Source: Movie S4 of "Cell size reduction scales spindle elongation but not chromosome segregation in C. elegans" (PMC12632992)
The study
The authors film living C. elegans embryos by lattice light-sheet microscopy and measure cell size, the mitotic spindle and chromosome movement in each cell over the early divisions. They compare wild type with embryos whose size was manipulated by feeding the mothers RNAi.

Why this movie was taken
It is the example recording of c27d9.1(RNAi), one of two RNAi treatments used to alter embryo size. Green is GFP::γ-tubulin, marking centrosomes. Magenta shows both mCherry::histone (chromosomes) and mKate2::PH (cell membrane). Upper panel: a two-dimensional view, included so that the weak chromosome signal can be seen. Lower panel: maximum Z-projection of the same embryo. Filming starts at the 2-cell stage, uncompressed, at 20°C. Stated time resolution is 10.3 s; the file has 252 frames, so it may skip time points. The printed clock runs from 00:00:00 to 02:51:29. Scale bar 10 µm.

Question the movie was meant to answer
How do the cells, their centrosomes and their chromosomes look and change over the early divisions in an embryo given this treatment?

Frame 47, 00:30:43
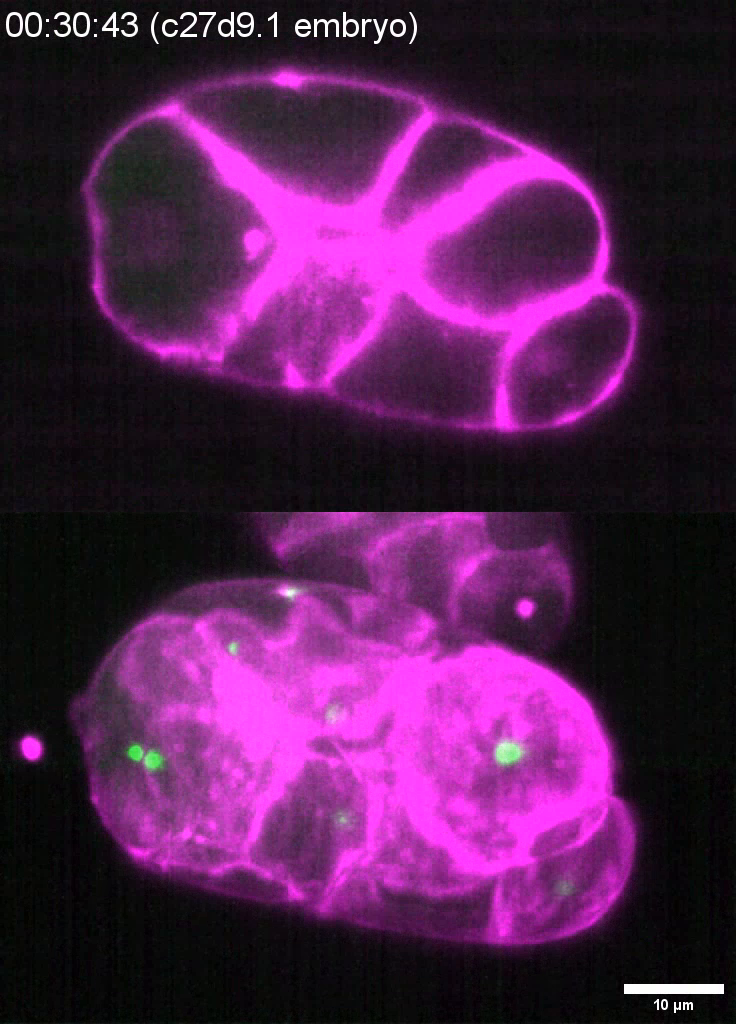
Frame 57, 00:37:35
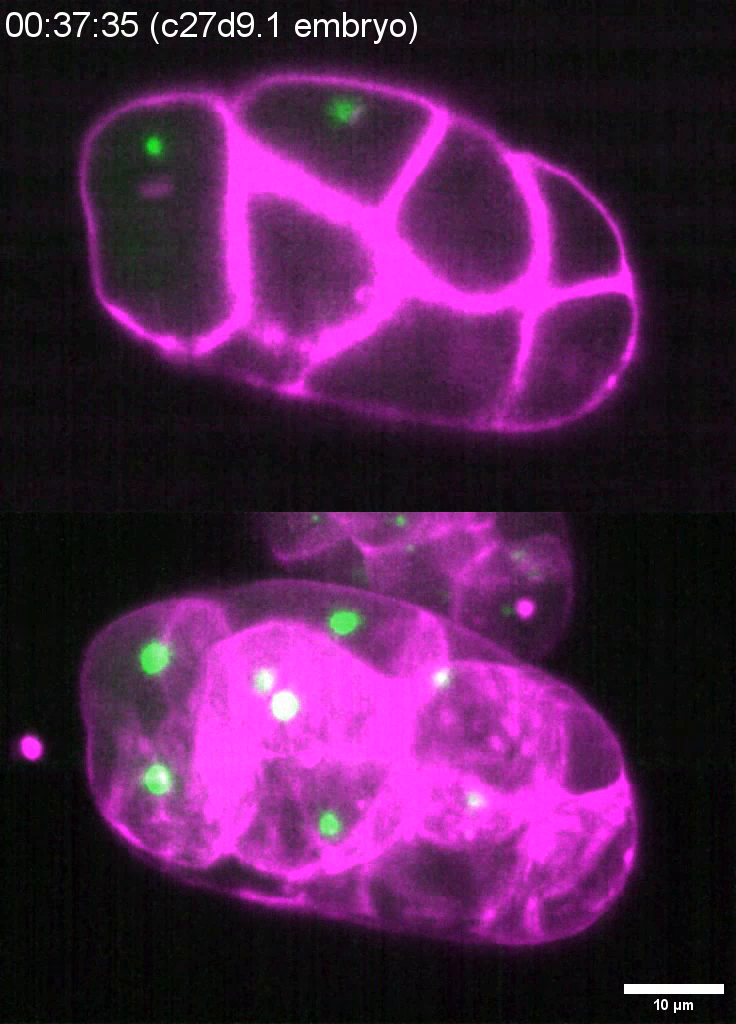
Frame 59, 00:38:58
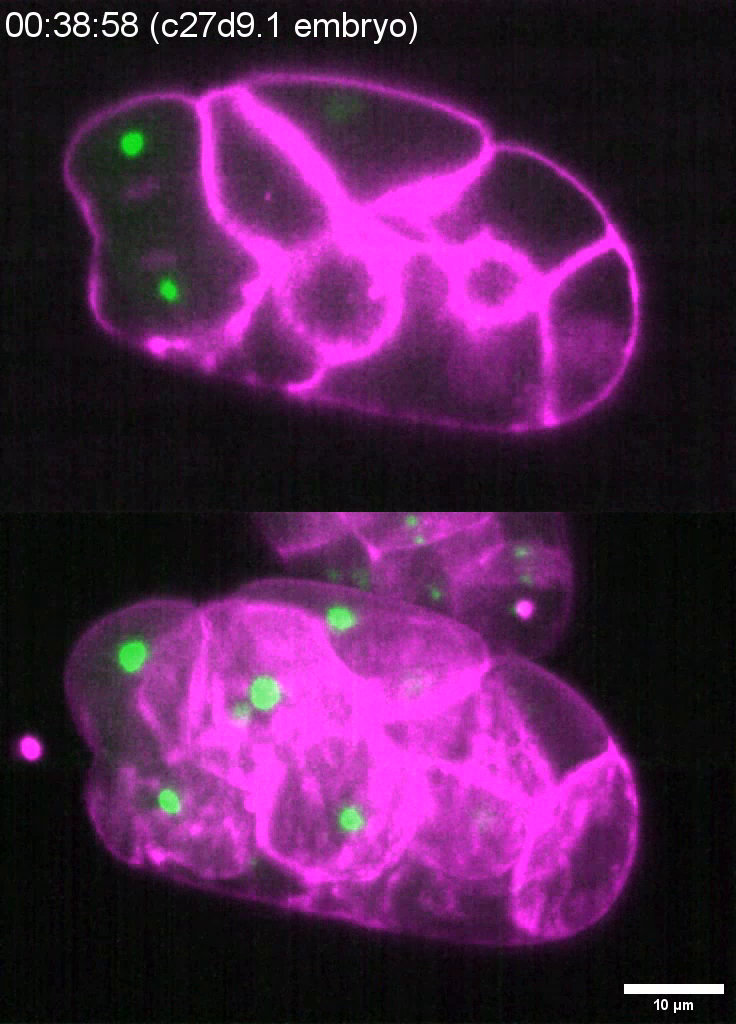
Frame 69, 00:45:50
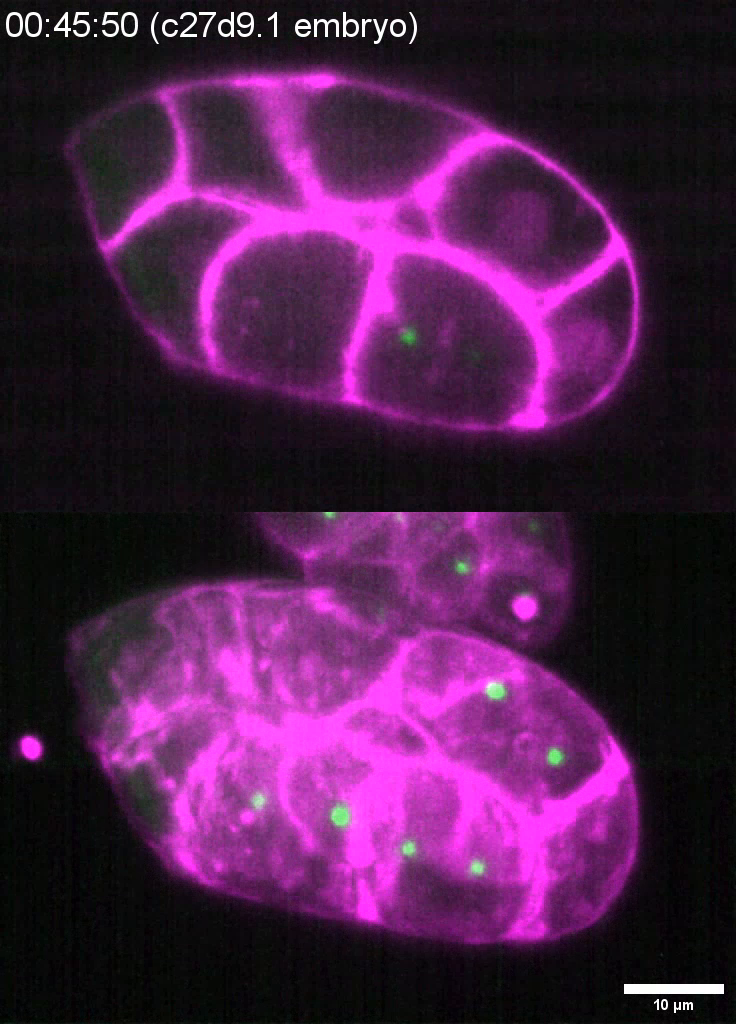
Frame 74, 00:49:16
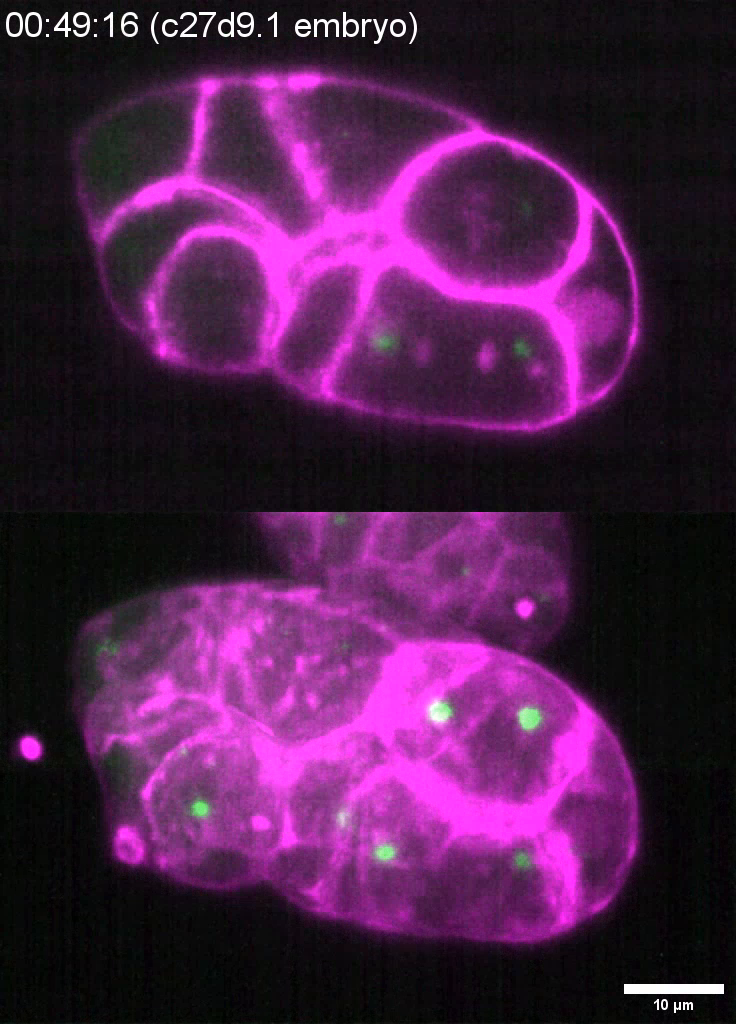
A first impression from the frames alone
Final anaphase pole separation is nearly the same in four cells whose metaphase spindles differ. Seen, from the notes: projected poles end near 14 µm in P2, 15 in E, 14 in C and 13 in P3, although they start at about 9, 7, 7 and 5 µm. The relative extension therefore rises from about 1.6-fold in P2 to about 2.6-fold in P3. P1 is the exception, ending near 22 µm. Inference: metaphase and anaphase lengths may obey different rules, with the end point set by distance to the cortex along the division axis or by a fixed extension mechanism. Long axes rather than volumes may matter.

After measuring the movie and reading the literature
Equal spindle end lengths are not general
In one enlarged worm embryo five cells end division with similar spindle lengths in a flat projection, but neither other embryo examined shows end lengths more alike than starting lengths, and the source paper's 3D tables show no general evening-out.

Worm blastomere spindles shorten slightly, then stretch in anaphase as cortical motors pull the poles. The first reader saw four cells of one enlarged embryo end with poles 13-15 µm apart although they started at different lengths, and proposed that start and finish obey different rules.

Three limits come first. Only projected lengths are available. My test of simple size scaling in this embryo went against it. And phase-matched starts could not be bracketed in the other movies.

The end points are real in projection: 4 of 4 named cells, and MS as a fifth, end at 13.2-15.0 µm; P1 (21.7) and an AB-derived cell (16.3) do not. The quoted 1.6- to 2.6-fold contrast is not sound. It uses projected minima, and at least two of the five spindles (P3, C) have one pole outside the single plane, suggesting tilt. Near anaphase onset the extension is 1.43- to 1.70-fold in 6 of 6 cells, with wide brackets because frames are 41 s apart.

Some narrowing remains. Across five cells the coefficient of variation is 9.4% at matched onset and 4.7% at the end, and bracket uncertainty alone rarely removes that difference. Nor are the cells equal: slice diameters are 20.6 µm in P2, about 18 in E and C and 13.8 in P3, so the published slope predicts a larger P2-P3 difference than the 1.2 µm seen. This counts against plain volume scaling in these cells, unless tilt or an off-centre slice is responsible.

But narrowing is not general. It appears in 0 of 2 other embryos: end lengths vary slightly more than projected minima in wild type (9.5% against 6.3%) and ani-2 (8.5% against 7.9%). In the authors' 3D Table S3, final length varies relatively more than metaphase length in 10 of 18 groups, and in the 8-cell stage of this RNAi the two are alike (8.6% and 9.1%). Stage means of final over metaphase length stay at 1.57-1.68 at 6 of 6 stages in this RNAi, though less constant in ani-2. The reader's refutation condition is therefore met for stage means, not tested for single cells.

The source paper measures initial, metaphase and final lengths and shows final length scaling with size, but its single-cell curves are from AB descendants, so these cells are not compared. That final length can be independent of initial length, with the end point set by cortical pulling, was shown in one-cell embryos (PMC7511230).

What remains open is whether axial length beats volume within a stage. Poles span 0.60-0.73 of axial length in 4 of 4 measurable cells, but cells lengthen with their spindles, so this is suggestive only.

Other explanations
1. One fixed end length: about 2%. 2 of 7 cells in this movie end outside the band (16.3, 21.7), and 3D stage means run 7.8-23.7 µm.
2. Fixed extension: about 3%. Midpoint-to-end gain is 4.4-6.2 µm in 5 cells but 8.5 in P1 (arithmetic on), and Table S3 gains run 2.9-9.6 µm.
3. End point set by axial cell length rather than volume: about 15%. For: small P3 ends nearly as long as larger cells and poles span 0.60-0.73 of axial length in 4 of 4 cells where both edges were found (P2, E, MS, P3). Against or untested: C, P1 (partly) and the AB cell gave no reliable edge; cells lengthen with the spindle in anaphase, so the ratio is partly circular; no z; not tested in WT or ani-2.
4. Final length independent of metaphase length within a stage: about 5%, not separable from 3 here. For: weak r, n = 5 and one-cell data in PMC7511230. Against: no general narrowing in 3D tables.

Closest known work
PMC12632992 (opened): same recordings; final length scales with size, and 3D metaphase and final lengths are tabulated by stage. Differs: no comparison of these lineages.
PMC13448692 (passages opened): published version; names geometry and lineage-specific regulation as future uses.
PMC7511230 (passages opened): nearest test of the idea; in one-cell embryos initial and final length are negligibly correlated across lines, and a cortical pulling model stops poles at a finite distance from the surface. Differs: one cell type.
Hara & Kimura 2009: known only as described in checks. PMC3639052, PMC6360954: tried, not available. PMC6391065: abstract only.
Left as new: only the unproven possibility that within a stage axial length predicts the end point better than volume.

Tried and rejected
My first account, that ends match because the cells are of similar size, was dropped after the slices showed unequal sizes. Threshold segmentation failed for E and MS and merged regions; watershed worked for P2, E (frames 70-71), C, P3 but not MS. Slices need not pass through the widest plane, least surely in P3. Automatic spot finding on raw green failed. Cortex search failed for the AB cell and is unreliable for C and P1 frame 9. Anaphase onset was not bracketed in WT or ani-2, so those comparisons use projected minima.

